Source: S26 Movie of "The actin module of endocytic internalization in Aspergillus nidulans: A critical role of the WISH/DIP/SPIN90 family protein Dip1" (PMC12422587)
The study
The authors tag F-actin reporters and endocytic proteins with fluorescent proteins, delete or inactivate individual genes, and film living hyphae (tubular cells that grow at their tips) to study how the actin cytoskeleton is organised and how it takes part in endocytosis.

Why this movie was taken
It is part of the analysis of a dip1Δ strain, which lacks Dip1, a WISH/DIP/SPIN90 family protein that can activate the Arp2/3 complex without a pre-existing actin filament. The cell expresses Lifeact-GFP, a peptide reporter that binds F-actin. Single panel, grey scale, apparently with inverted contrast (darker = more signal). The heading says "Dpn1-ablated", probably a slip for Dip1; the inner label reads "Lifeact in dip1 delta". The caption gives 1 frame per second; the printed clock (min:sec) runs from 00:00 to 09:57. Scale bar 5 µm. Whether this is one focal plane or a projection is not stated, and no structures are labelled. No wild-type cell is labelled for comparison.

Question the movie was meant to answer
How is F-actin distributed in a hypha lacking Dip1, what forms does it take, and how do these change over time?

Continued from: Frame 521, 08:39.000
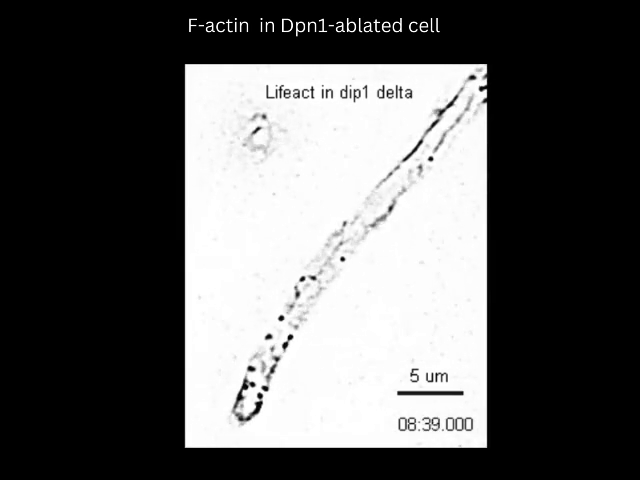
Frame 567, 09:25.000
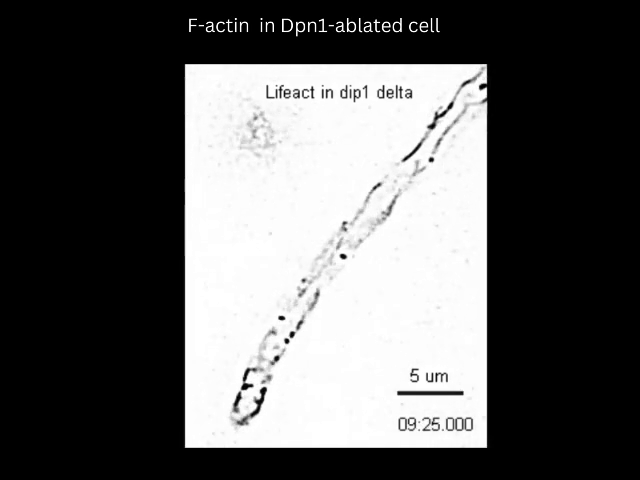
A linear actin cable now crosses the hypha and joins the flank where patches are lined up, while the cap bundle rebuilds. By 527 s, the curved strand behind the subapical foci loses its beaded ends and becomes a smooth line. Its leading end reaches the former wedge's flank by about 542–550 s and bends forward along it, nearly meeting a new streak behind the puncta by 565 s. Elongation with sliding could do this, and argues against condensation as the strand's only fate.

On that flank, the remains of the bundle that had slid back from the cap resolve into a row of four puncta by 527 s. Three last to 565 s; the other fades, so completion stays slow and uneven. The midhypha patch has now persisted for about a minute. On the opposite flank, the focus that had travelled rearward for more than two minutes fades into mesh by about 530 s, its forward partner stops drifting and holds, and the one nearest the cap fades by 557 s after more than two and a half minutes at its site. Late fading after a long stay fits delayed completion, while the travelling focus may have been cable-bound actin that dispersed.

The cap's foci on this opposite flank fuse into a bundle with a transverse bar at its base. The apical arc breaks up without measurable advance.

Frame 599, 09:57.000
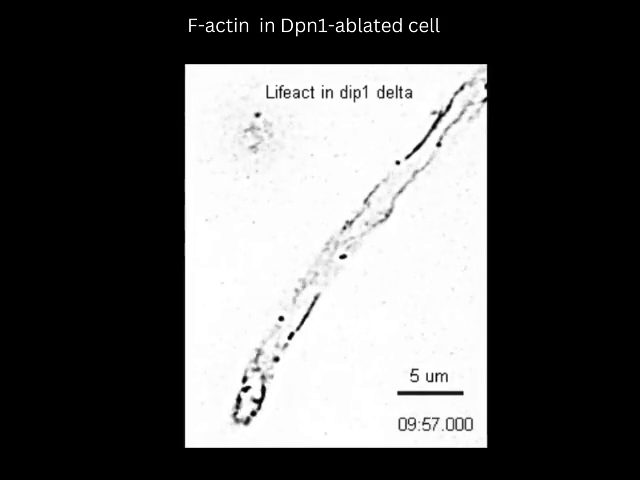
The hypha ends with actin shifting toward bundles along the former wedge's flank, while its slowest patches still have not finished. The streak behind the subapical puncta consolidates into a straight, dense bundle about 3 µm long by 597 s. Two puncta just ahead of it join into a bar by 581 s, perhaps by crosslinking or new filaments between them. The front punctum, the opposite flank's focus and the midhypha patch all hold position. The midhypha patch has now lasted about 95 s and the opposite focus about 160 s, both far longer than wild-type patches in this study.

Farther back, a punctum about 110 s old stays still until about 586 s, then moves roughly 1.2 µm rearward along a cable by 597 s. Such late bursts fit either capture by a cable or internalisation after a long delay. On the opposite flank, a new punctum appears by 586 s at the end of a thickening cable, compatible with filament seeding.

A strand briefly closes the cap's base at 581–586 s, then loosens as the apex becomes beaded. Without Dip1, this cell still starts patches and remodels bundles, but over ten minutes its tip has crept forward only about 0.3–0.4 µm. Another *dip1Δ* hypha in the study extends visibly within two and a half minutes, so the near-arrest here cannot be attributed to Dip1 loss alone.

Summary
Hyphae normally divide actin between formin-built cables, which support vesicle delivery, and Arp2/3-built endocytic patches behind the tip. Dip1 can help start patches by giving Arp2/3 a first filament. In this *dip1Δ* hypha, F-actin remains concentrated near the tip but switches repeatedly between bundles and spots. A nearly continuous apical sheath (00:00) loses its longer flank by 01:04, rebuilds as beaded bundles by 02:32 and 04:04, and fragments again by 04:38. Cap actin repeatedly slides back from the apex at roughly 0.02–0.05 µm/s (about 01:20–02:32, 03:04–03:40), and detached flank bundles move rearward (05:34–06:10, 06:32–07:40), the later one breaking into a row of puncta. Dense bodies form at the cap's base around 05:34–06:02; one reopens into a bundle by about 06:32, while the other dwindles in place by about 06:59.

Patch-like puncta keep appearing and finish late. Some fade within 30 s, but many hold one site for 100–160 s (for example 00:00–02:40 and 01:58–03:46). The tip creeps forward only about 0.3–0.4 µm in ten minutes, although the cell keeps remodelling its actin; reported *A. nidulans* hyphae can extend about 1 µm per minute (PMC5880334).

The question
The movie answers the question for this cell. F-actin occurs as a cap, flank bundles, long cables, faint mesh and sparse puncta (00:00, 02:32, 05:10, 07:04, 09:57). Bundles bead, break, slide and rebuild within tens of seconds, while puncta start throughout, some beside cables and some without one in view. Dip1 is therefore not strictly required for patch-like actin to form.

Turnover is slow: about a quarter of the round spots that last at least 8 s exceed a minute, whereas in a wild-type hypha of the same study the comparable median is about 10 s and none reach 30 s. Its actin also gathers in a collar behind the apex, not in a sheath reaching the apex. Longer actin-patch lifetimes are known in fission yeast lacking Dip1 (PMC13715591). However, another *dip1Δ* hypha in the study has a similar apical sheath with rearward-moving cables but a visibly advancing tip, and most of its patches last about 10–20 s. So the sheath and cables recur without Dip1, whereas the extreme patch delay and near-arrest may reflect a stalled cell or a wrong time base. Lifeact alone cannot distinguish endocytic patches from compacted bundles or show internalisation, high Lifeact levels can themselves slow actin (PMC4860496), and focus is uncertain.

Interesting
1. Puncta repeatedly appear from, or beside, streaks (00:51, 05:30, 08:27). Cable fragments could seed Arp2/3 without Dip1. I am moderately sure of the association and unsure of the cause. Image Lifeact with an Arp2/3 subunit and fimbrin, then acutely inactivate the formin SepA or cofilin; seeding predicts altered patch initiation.

2. Dense bodies at the cap's base form from strands and reopen (05:34–06:32, 07:19–07:32). This could be reversible bundle compaction by crosslinkers or myosin, rather than endocytosis. I am moderately sure. Test whether they contain tropomyosin or endocytic coat proteins, and image in three dimensions.

3. Actin moves in two ways. Bundles and one focus drift rearward steadily at about 0.03 µm/s (the focus covers nearly 4 µm, 06:25–08:40), while some puncta move 1–2 µm in bursts above 0.1 µm/s (06:52–07:04, 09:46–09:57), one later returning toward the tip (07:20–07:33). Most long-lived puncta also move more in the last tenth of their life, as expected if late patches internalise. I am fairly sure of the movement and unsure of the cargo. Co-image FM4-64 and a coat protein; test dependence on formin, myosin and microtubules.

